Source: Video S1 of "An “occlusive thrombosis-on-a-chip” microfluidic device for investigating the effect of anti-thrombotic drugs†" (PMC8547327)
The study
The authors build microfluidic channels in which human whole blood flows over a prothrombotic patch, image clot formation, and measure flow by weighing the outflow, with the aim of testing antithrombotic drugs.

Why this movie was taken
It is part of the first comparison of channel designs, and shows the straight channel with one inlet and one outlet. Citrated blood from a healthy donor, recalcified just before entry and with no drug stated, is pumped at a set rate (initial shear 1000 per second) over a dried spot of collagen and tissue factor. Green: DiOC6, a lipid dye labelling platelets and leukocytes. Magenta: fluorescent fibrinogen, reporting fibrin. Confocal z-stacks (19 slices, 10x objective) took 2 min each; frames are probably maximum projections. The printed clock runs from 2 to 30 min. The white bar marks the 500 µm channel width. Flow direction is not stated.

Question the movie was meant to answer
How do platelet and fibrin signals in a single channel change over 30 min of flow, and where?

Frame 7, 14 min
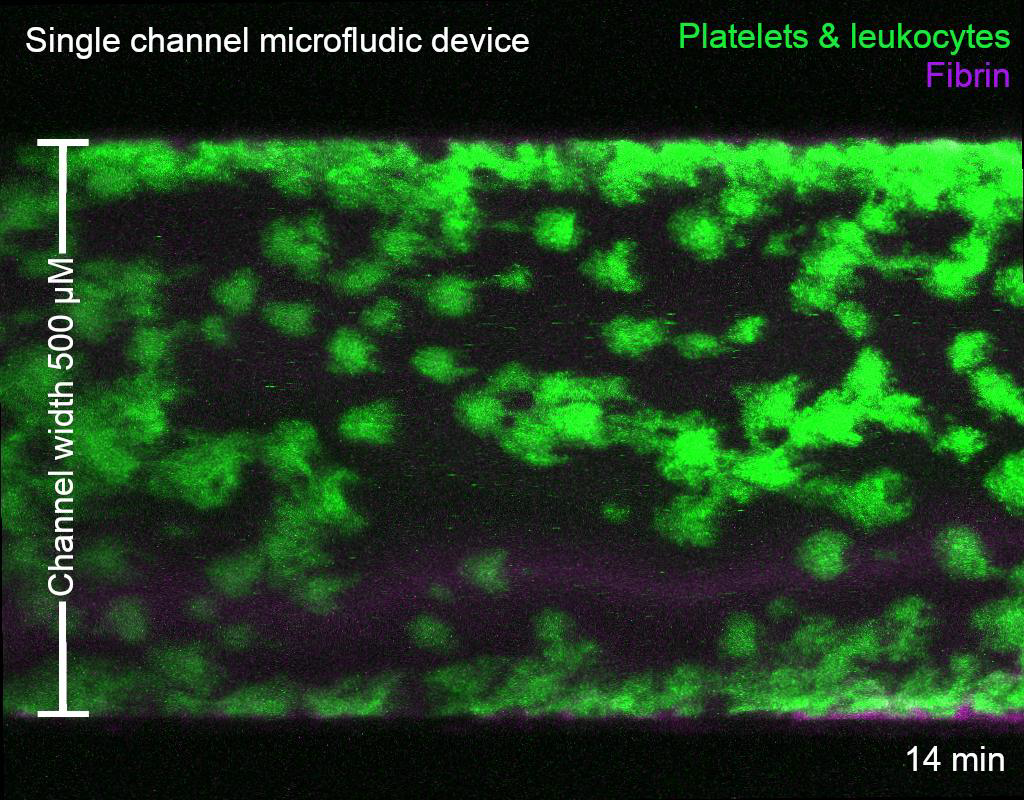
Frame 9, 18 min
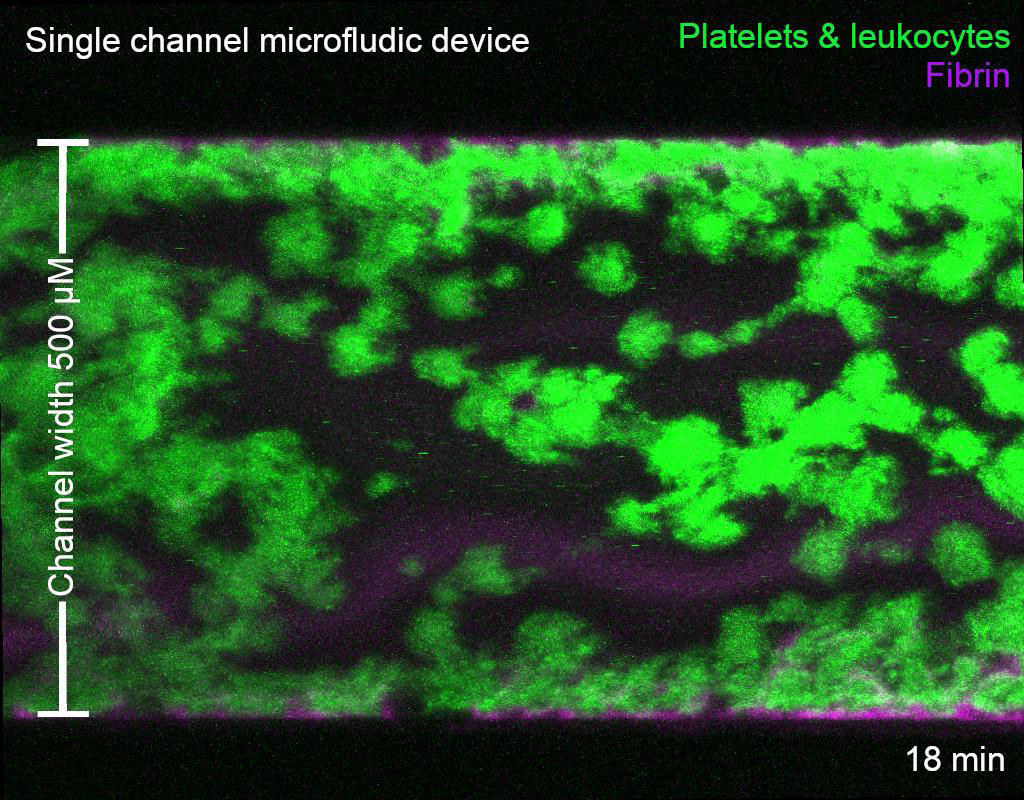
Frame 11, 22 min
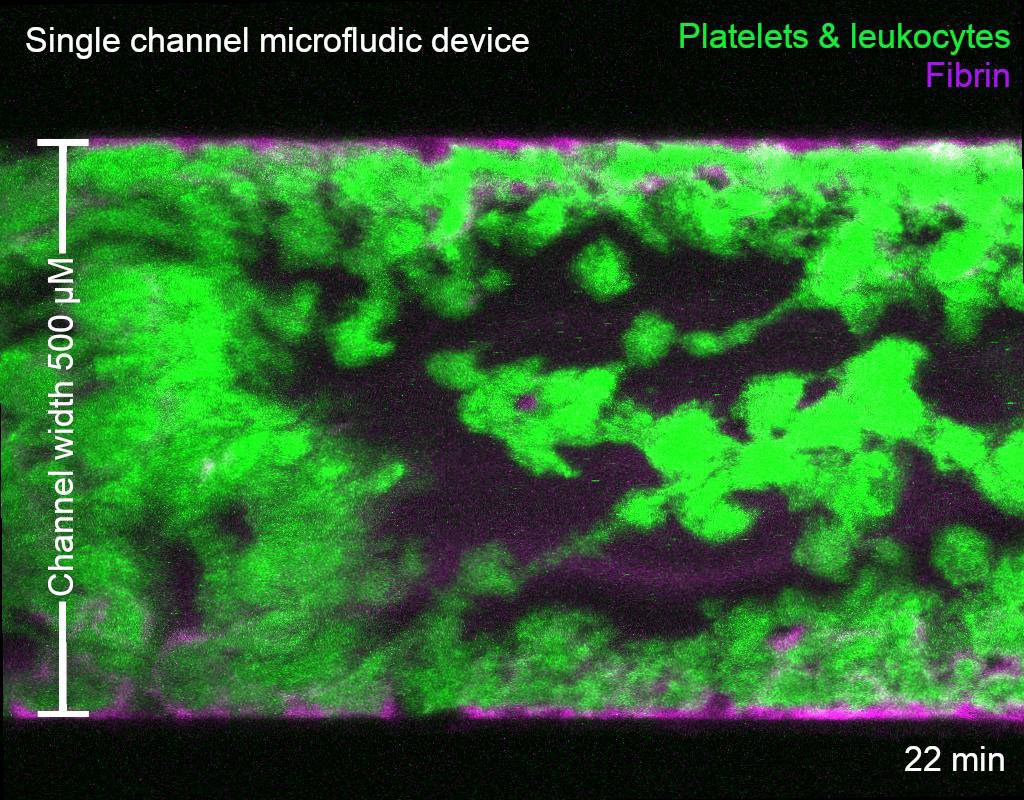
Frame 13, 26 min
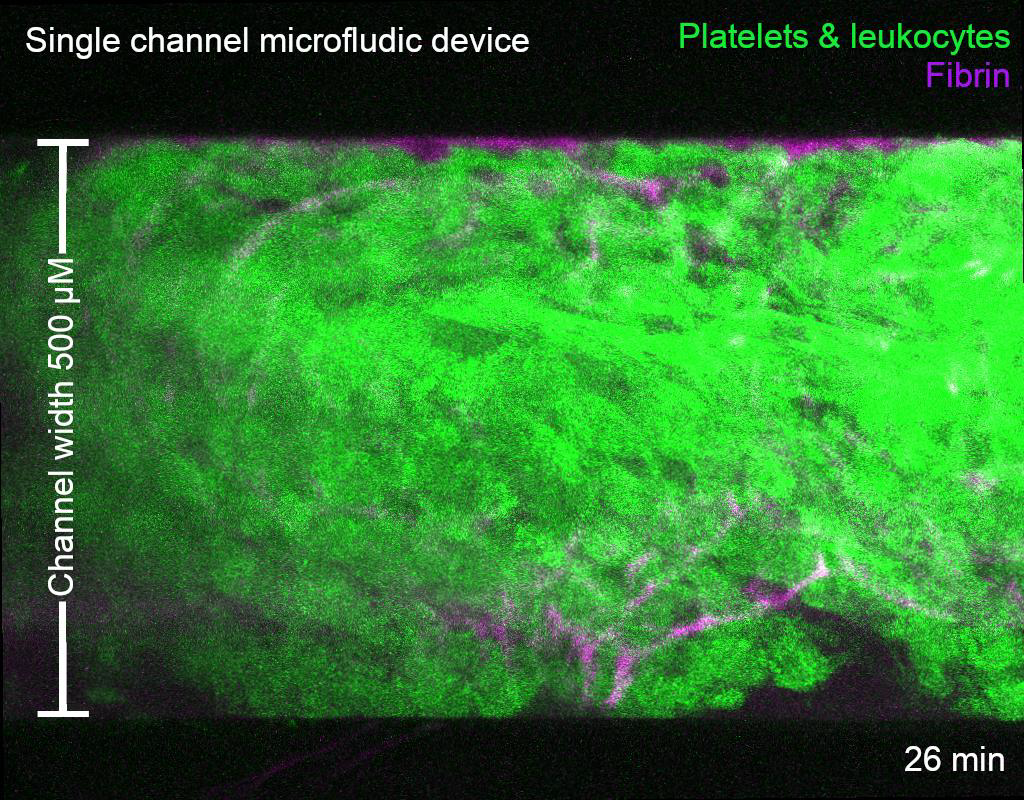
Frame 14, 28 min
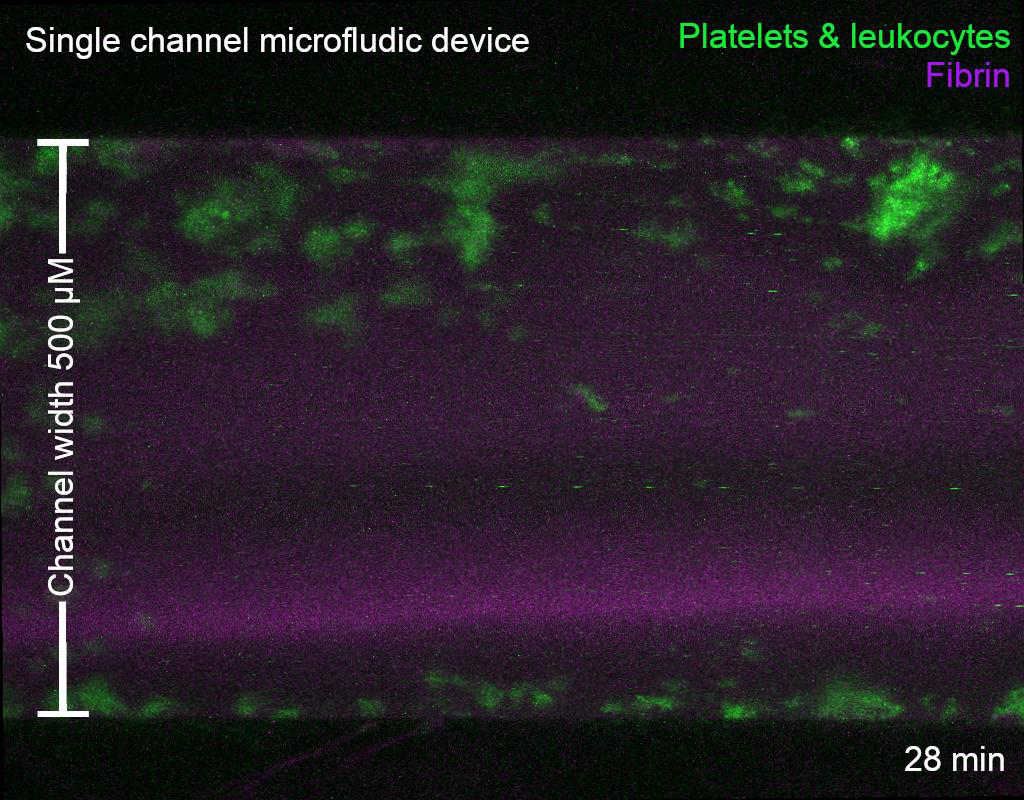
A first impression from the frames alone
The occluding mass may be an upstream clot sliding into view, not local thrombus growth. Frames: until 20 min platelets add slowly to fixed aggregates. From 20 to 24 min a broad mass with swept, curved texture spreads from the formerly sparser end and surrounds the midchannel thrombus, which keeps its shape. This differs in speed and texture from the earlier anchored growth. Inference: the final blockage could be a soft clot formed outside the field and pushed in, so occlusion would report upstream mechanics more than adhesion on the imaged surface. Rapid recruitment of flowing platelets remains possible.

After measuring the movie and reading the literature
A clot may creep downstream before breaking away
In one movie of blood flowing over a clot-forming patch, a loose platelet mass on the upstream side suddenly spreads across the view, part of it apparently shifting downstream, and within four minutes most of the clot is gone.

What could not be tested comes first. This is one event in one movie, and with 2 min maximum projections and a single platelet dye nobody can tell old clot from newly caught platelets.

The change the first reader saw is real. Platelet signal grew 12-16% per frame up to 22 min, jumped 38.5% by 24 min and fell 80% between 26 and 28 min. The midchannel thrombus kept its place to 24 min.

Did the mass move? Between 22 and 24 min, 142 left-side patches could be matched in agreement with their neighbours; 84 of them shifted more than 7 um, 84 of 84 downstream, against 3 of 98 moving on the right. Both sides lie in the same images, so stage drift is not the cause. Three results weaken this. At 14 to 18 min the same method finds shifts of similar size pointing upstream (54 of 61, then 34 of 38), which I take for growth, so shape change can mimic motion. Most movers at 24 min lie near the left margin (60 of 84 at x<220); the advancing front is not tracked. And a measure of texture alignment did not rise. Shift at the left margin was about 10 um, whereas the front advanced roughly 180-360 um, so trackable sliding does not explain the fill.

Did it come from outside? Flow runs left to right (Fig. 1c), so the mass is upstream. But separate aggregates had already merged there into a ring-shaped clump between 14 and 20 min, and by 20 min that zone was fuller than the middle. An outside source is not needed, though not excluded.

Was it a final blockage? No flow record supports that: 0 of 4 single channels occluded (Fig. 1e). By 26 min the upstream end was emptying, and by 28 min most of the clot had gone. The paper calls this embolism, cites this video and explains it by rising pressure.

I read 22-26 min as embolism in progress, about 55%: a soft mass grown in view, partly dragged around anchored aggregates while still gaining platelets. The drag and its link to detachment are inferred. A published simulation has the same sequence, and detachment is well measured; the most relevant experiment could not be opened. What is left is a caution that the late platelet peak in single channels may partly report clot movement. The pressure-relief movie is still at late times (1 of 457 patches), but its flow has probably stopped, so it is a weak control.

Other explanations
1. Rapid capture of flowing platelets, little sliding: about 25%. For: 38.5% more green; a dark hole near (233,520) stays nearly in place at 20-22 min; growth alone can give apparent shifts (14-18 min). Against: 84 of 84 downstream at 24 min, a reversal of the earlier direction. It probably contributes in any case.
2. Soft clot formed outside the view and pushed in (first reader): about 15%. For: the left edge stays covered at 24 min while patches beside it shift inward. Against: an in-view precursor for at least 8 min; about 10 um inward shift at the left margin. Not excluded: unmatched upper layers could be faster.
3. Artefact for the whole effect: about 5%. Stage drift is excluded by the still right side and walls in the same frames; saturation is 4-6% of pixels at x 100-600. Smear in the 2 min stack must enlarge a moving object, so the 24 min fill is an upper estimate.
Beaded fibrin chain at 24 min: one speck in successive slices, or a beaded strand; spots are unequal and the right side also has 8 spots. Not used as evidence.

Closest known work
Nearest opened: PMC10275038 (simulation preprint, opened in part). Thrombus as a viscoelastic material; large pieces peel from the upstream end of a stenosis, lodge and briefly occlude, then move on. Same sequence; differs as a stenosis model, not an experiment.
PMC8547327 (source, opened): same movie, reports the detachment and its pressure explanation, not the 22-24 min step.
PMC3880267 (opened in part): human blood in stenotic microchannels, detachment defined as flow resuming after occlusion; no motion tracked before it.
PMC7224566 (opened in part): phase-field theory of thrombus deformation and emboli.
PMC7596481 (opened in part): occlusive clots shrink at 4-8 um/min; contraction, with slight upstream movement.
PMC3418805 (Colace 2012, thrombus growth and embolism on tissue factor-bearing collagen): tried, not in the open collection; probably the most relevant experiment, unread.
Left as new: only the description of the step before embolism in one movie.

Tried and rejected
Structure-tensor coherence for 'swept' texture: no rise. Unfiltered patch matching: false large jumps. A first forward-backward run gave no output. Share of patches >8 px as evidence: dropped, since the mismatched pair gives 0.88-1.00; replaced by neighbour-agreeing counts, which also exposed the upstream shifts at 14-18 min. Strain gradient along the channel: not claimed, medians are 12, 12, 9, 20 px with only 11 patches in the last bin. Fibrin chain as speedometer: not claimed. Matching after 24 min: fails.

